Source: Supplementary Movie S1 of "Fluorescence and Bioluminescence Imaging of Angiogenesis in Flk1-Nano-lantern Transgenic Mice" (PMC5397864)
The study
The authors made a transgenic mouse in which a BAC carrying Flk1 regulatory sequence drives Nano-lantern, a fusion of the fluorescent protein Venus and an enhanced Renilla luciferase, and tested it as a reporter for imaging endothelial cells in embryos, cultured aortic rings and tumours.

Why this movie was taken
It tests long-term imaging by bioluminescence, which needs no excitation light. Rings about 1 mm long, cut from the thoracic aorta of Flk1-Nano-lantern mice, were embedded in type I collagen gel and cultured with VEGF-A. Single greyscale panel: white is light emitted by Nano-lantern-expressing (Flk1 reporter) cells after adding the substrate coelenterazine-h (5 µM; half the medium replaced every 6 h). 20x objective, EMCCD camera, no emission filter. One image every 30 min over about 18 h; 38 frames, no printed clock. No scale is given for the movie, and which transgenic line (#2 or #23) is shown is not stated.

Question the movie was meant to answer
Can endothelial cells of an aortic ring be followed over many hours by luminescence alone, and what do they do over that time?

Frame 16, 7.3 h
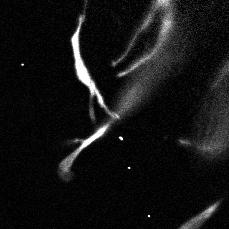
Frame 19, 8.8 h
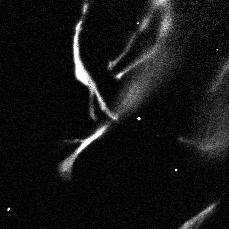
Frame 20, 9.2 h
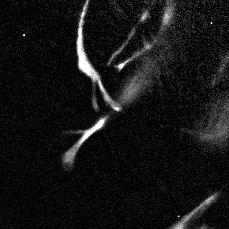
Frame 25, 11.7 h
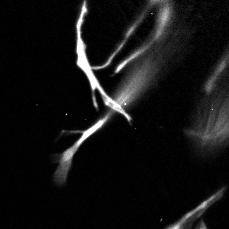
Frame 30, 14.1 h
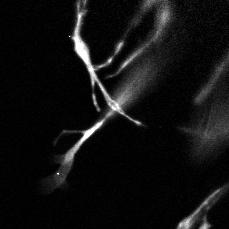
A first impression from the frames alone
A sprout turns sharply just after its tip comes very near, and may touch, its neighbour's tip. Seen: at 9.2-10.2 h the neighbour's flared tip has a prong pointing at the first sprout's tip, and the two nearly touch at 10.2 h. By 10.7 h the first sprout has kinked away from the neighbour and heads across the gap to the forked cord, while the neighbour's flare begins to narrow. Inference: the turn may be contact repulsion or a signal exchanged between sibling tips, not only attraction to the cord as the notes proposed. The near coincidence of both tips changing is the clue. It is a single event.

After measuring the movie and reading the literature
Sprout bends after passing close to its neighbour
One vessel sprout bent and joined a nearby vessel cord just after passing very close to its neighbour; both sprouts ended up bending toward that cord, so pulling toward the cord is the simpler explanation, but with one close pass a push from the neighbour cannot be ruled out.

Two sprouts grow side by side from the ring toward a bright forked cord. The first reader saw one (A) bend sharply just after its tip neared the other's (B), and suggested repulsion or a signal between them.

The limits come first. This is one close pass by one pair of sprouts in one ring, in flat projection, sampled every 30 min. Contact in depth, molecular cause and collagen structure are untested, and the paper's other movie cannot help.

The bend is real. A's end swings from about 56 to 16 degrees below horizontal, mostly between 10.2 and 10.7 h, while its shaft holds course; all 27 tracing settings succeed. A then joins the cord. A faint bridge of light between A and B rises from background at 8.3 h to about a fifth of A's brightness at 10.2 h and fades by 12 h. Two details need correcting: the tips were closest at 8.8 h, and at 10.2 h B's prong lay beside A's shaft, behind A's tip. A 10-pixel field jump at 8.8-9.2 h makes that step unreliable.

What favours an interaction? The bridge peaks just before the turn. A's new heading is closer to straight away from B's prong (6-9 degrees) than to the nearest point of the cord (29-45). B's facing prong is gone by 10.7 h.

What favours simple steering to the cord? Two of two sprouts bend to the same side, toward the cord, at a similar distance from it; repulsion would tend to push B the other way. A also hooked left at 1.0 h with B's nearest light about 28 pixels away, and lost the hook by 1.5 h. But that hook is firm in one blurred frame, and B's bend happened with A still only a few pixels away, so neither is a clean control.

I put steering to the cord at about 60% and an effect of the neighbour at about 20%. The movie cannot decide between them.

Fig. 6B of the paper shows the close pass at 10.5 h and both bent ends at 13.0 h, without comment; Supplementary Fig. 4 shows fixed rings only. A sprout in collagen that changes direction and joins another vessel is already in print (PMC6713949). What remains new is the close pass just before the turn, seen once. Deciding needs three-dimensional imaging every few minutes of many sprout pairs, with and without a cord nearby.

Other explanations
1. Contact repulsion or a signal between sibling tips (about 22%). For: order of bridge peak and turn, heading closest to 'away from the prong', kink beside the prong, and B's upper prong gone by frame 23 while B leads with its lower prong. Against: B then bends to A's side and keeps close to A; A's tip had already passed the prong; A hooked earlier without B close (1 event).
2. Spontaneous wandering that happened to meet the cord (about 12%). For: flaring and prongs at frames 16-19, hook at frame 3. Against: both sprouts bend the same way at a similar distance from the cord.
3. Artefact of the frame 19-20 jump, focus or compression (about 3% for the turn). Against: the main turn falls at frames 22-23 with drift of about 0.1-0.2 px and is found with 27 of 27 settings. For the touch itself, overlap in depth remains quite possible.
Remaining about 3%: other causes, such as an unlabelled cell or fibre in the gap, not visible here.

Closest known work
Nearest, opened: PMC6713949, review of neovessels in collagen. Its Fig. 5 (from Edgar et al. 2014) has a neovessel that grows, changes direction and inosculates with a second one; it also describes aligned collagen tracking sprouts toward each other. Same: a sprout in collagen turns to join another vessel. Left as new here: only that a sibling sprout was passed closely just before the turn, in 1 event.
PMC6594931 (opened), mouse aortic explants: fitted repulsion between endothelial cells within about 8 µm and attraction at 8-30 µm inside a branch, and it says endothelial cells tend to keep contact. Differs: cells in one branch, not two sprouts.
PMC2762315 (abstract only): model in which tip cells meet and fuse. PMC8412281 (abstract only): endothelial Sema3fb regulates zebrafish sprouting; not tip-to-tip avoidance in the abstract.

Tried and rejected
My first draft said that 'away from B' and 'toward the cord' are nearly the same direction for A: measured, they differ by about 23-43 degrees and A follows the former more closely, so I withdrew that and moved the verdict from 'not supported' to 'cannot tell'. The early hook was first given for frames 2-3 with 33 px to B's tip; it holds by measurement at frame 3 only, and the nearest B light is about 28 px away.
Traces rejected: B before frame 19 and A after frame 23; A at frame 21 and B at 23-27 and 35; B at frames 22-27 succeeded in only 4-15 of 27 settings, so when B began to bend is not known from measurement. First bridge run cut off A at frames 16-19, redone in a check. The lower-left side branch also hooks but has a flared tip nearby, so it is not a clean control. Searches on repulsion, guidance and Eph/ephrin, turning and anastomosis (14, 15, 21, 25) and luminescent rings (27) gave no paper whose title or opening describes sibling sprouts turning after near contact; papers outside this index were not searched.

